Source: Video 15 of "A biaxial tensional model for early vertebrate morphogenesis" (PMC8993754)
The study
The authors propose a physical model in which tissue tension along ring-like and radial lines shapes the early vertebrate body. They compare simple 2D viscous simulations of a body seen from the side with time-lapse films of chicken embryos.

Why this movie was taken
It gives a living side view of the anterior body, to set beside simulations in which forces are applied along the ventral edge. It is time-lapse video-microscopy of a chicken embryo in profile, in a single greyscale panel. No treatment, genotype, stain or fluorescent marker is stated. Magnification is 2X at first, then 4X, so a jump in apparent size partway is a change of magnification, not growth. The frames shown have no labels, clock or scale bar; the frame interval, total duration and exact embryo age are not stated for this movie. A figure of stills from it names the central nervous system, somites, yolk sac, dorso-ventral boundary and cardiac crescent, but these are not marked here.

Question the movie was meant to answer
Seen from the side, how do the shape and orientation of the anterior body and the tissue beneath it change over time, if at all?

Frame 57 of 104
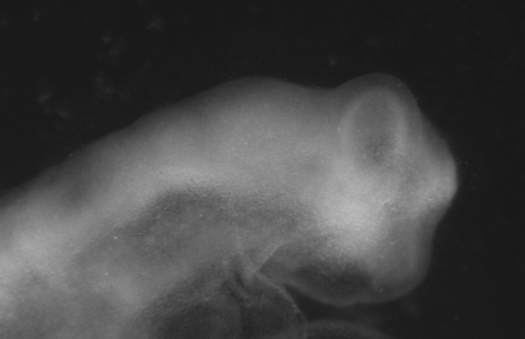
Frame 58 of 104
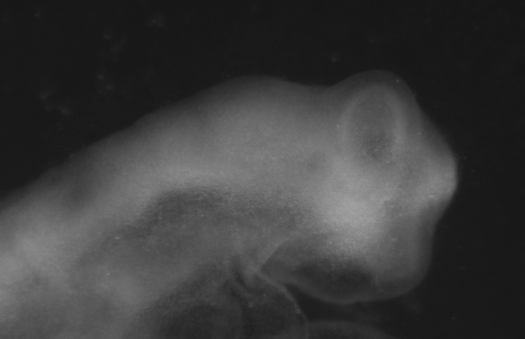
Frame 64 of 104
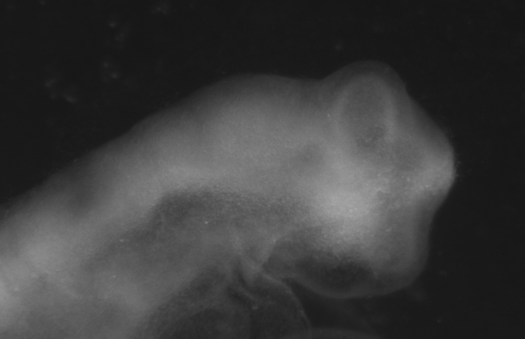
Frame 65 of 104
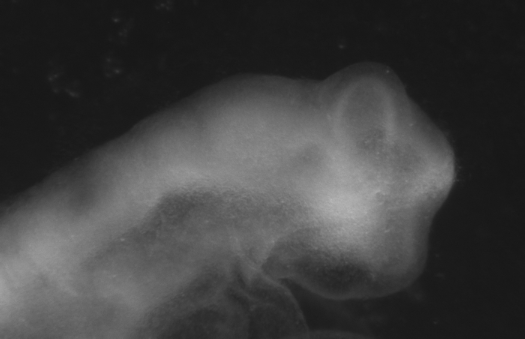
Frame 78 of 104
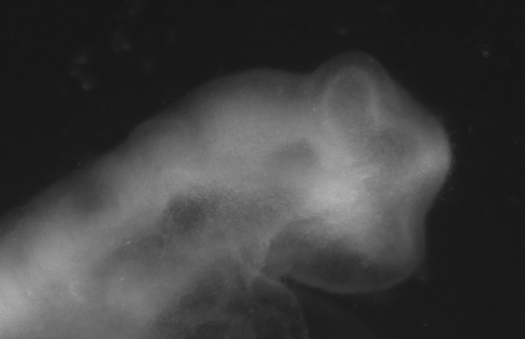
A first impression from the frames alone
Landmarks on the near side of the head drift back from its front edge, which suggests a sideways turn or forebrain lengthening rather than roll alone. Seen: a small sharp hook or edge can be followed through most 4X frames. Its distance to the blunt front grows by roughly a third between frames 57 and 98. The oval's distance to the front grows by about a fifth up to frame 78, then levels off. Inference: tipping in the image plane as a rigid body cannot change these distances, and a pure roll about the long axis should move landmarks mainly dorsally or ventrally. A backward drift fits the front of the head yawing toward the viewer, the forebrain growing ahead of the eye region, or surface ectoderm sliding over the brain. This qualifies the notes' reliance on roll, and part of the apparent unbending and refolding may be projection.

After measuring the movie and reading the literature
Chick head turns while filmed in profile
In a side-view film of one chick embryo, the tissue just behind the front of the head appears to stretch by about half, and tracking suggests that the head is mostly turning out of the picture plane by roughly 27 degrees, with some real change of shape as well.

This is one embryo in one film. No depth was imaged, so any out-of-plane turn is inferred.

By the 4X part the 'profile' has been lost. Between frames 24 and 57 the near eye climbs from the middle of the head to its dorsal outline, and a dark lobe emerges below. I read this as the head rolling to show its ventral face; the lobe's identity as the far eye side is inference.

The reported drift is real. The hook is one trackable feature. From frame 57 to 98 its distance to the front edge grows from 64 to 85 px (+32%), and to the front patch by 44%. The oval also recedes, by about 30% at its top up to frame 78, then levels; the reader's fifth was too small. Magnification is excluded because other distances hold or shrink. The change is local: 25 tracks behind the front stretch 1.53-fold (1.33-1.72), while 31 tracks further back stay at 1.00 (0.95-1.05). None of the three exposure jumps leaves a step.

Is it a turn? A rigid 3D head fits 90 tracks to 1.39 px against 3.0 px for in-plane motion, with a turn of about 27 degrees about a near-vertical image axis; roll-like axes fit worse. So roll alone fails here, as the reader said. In simulations, the real fit advantage appeared in 13 of 15 turns and 0 of 30 growths, and the real angle matched the turns.

Against this, one-direction growth fits almost as well (1.426 against 1.404 px) and held-out prediction is a tie. A two-direction growth model, with an extra number per track, fits better than either (1.01 px), so some true deformation is present. Tissue behind the band does not shorten as a face-on turned surface should. The direction of the yaw, toward or away, cannot be recovered. A mixed model was not fitted.

Video 2, a dorsal view of another embryo, gives context only: the eye falls behind the front by 17% while the ear-to-eye distance stays within 3%. Turning, flexing and growth occur together there too.

The source text, Fig. 10 and supplement describe only ventral flexure in a flat profile. Forward flexure and directional forebrain growth are already reported, and head torsion is textbook knowledge. I conclude that this is mainly normal turning and flexing seen in projection (75%), with growth contributing. Its cause is untested. The practical point is a caution for this film: angles and lengths in its 4X part should not be set beside a 2D simulation without depth information.

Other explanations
Local lengthening ahead of the eye region: about 20% as main cause, likely as a contributor. For: near-equal fit and held-out tie, the better two-direction fit, no shortening behind the band, anisotropic forebrain growth known at HH10-20 (PMC12830808). Against: 0 of 30 growth simulations gave the real fit advantage, and the largest angle they gave was 17 degrees; the head visibly changes pose just before.
Surface ectoderm sliding over brain: under 5%. Many landmarks look like internal contrast and move with low-rank coherence, but layer depth was not measured, so it is not excluded.
Pure roll in frames 57-104: rejected as sole cause (2.2-2.8 px).
In-plane tilt (3.0 px) and uniform magnification (2.93 px): rejected.
Focus, exposure or splice artefact: rejected; no step at 3 of 3 jumps.
Relaxation or drift of a mounted embryo: a possible cause of the turning, untested. The supplement says profile views need tweezers or a horizontal microscope, not which was used here.

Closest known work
Nearest: PMC8993754 (source; passages, Fig. 10 and supplement opened): the same film, read as flexure in the profile plane. What is left as new is only the measurement that its 4X part contains about 27 degrees of apparent out-of-plane turning and local apparent stretch.
PMC10973335 (opened, passages): classically observed forward rocking of the chick head and brain ballooning; its measured rotations are in lateral view and electrically evoked.
PMC9674774 (opened, passages): pronounced day-2 forward flexure, forebrain dilation, rotatory eye-territory movement; no projection or landmark test.
PMC12830808 (opened, passages): HH10-20 chick forebrain fate map, directional growth towards the eye; supports the growth rival.
PMC4129494, PMC7351196 (opened, passages): torsion of the heart tube, not the head.
PMC6557252 (opened, passages): axial-twist hypothesis; conceptual only.
Chick head torsion is textbook knowledge; dedicated brain-torsion papers were not found.

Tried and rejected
Uniform scaling, in-plane rotation, planar affine and roll-only models. Splice and exposure steps. A first Video 2 tracker stuck by rounding sub-pixel motion, replaced in a check. Sign of the yaw: undetermined. Held-out prediction did not separate turn from growth. The simulations reuse track residuals as noise and cover 3 simple models, so they support a turn without proving it.

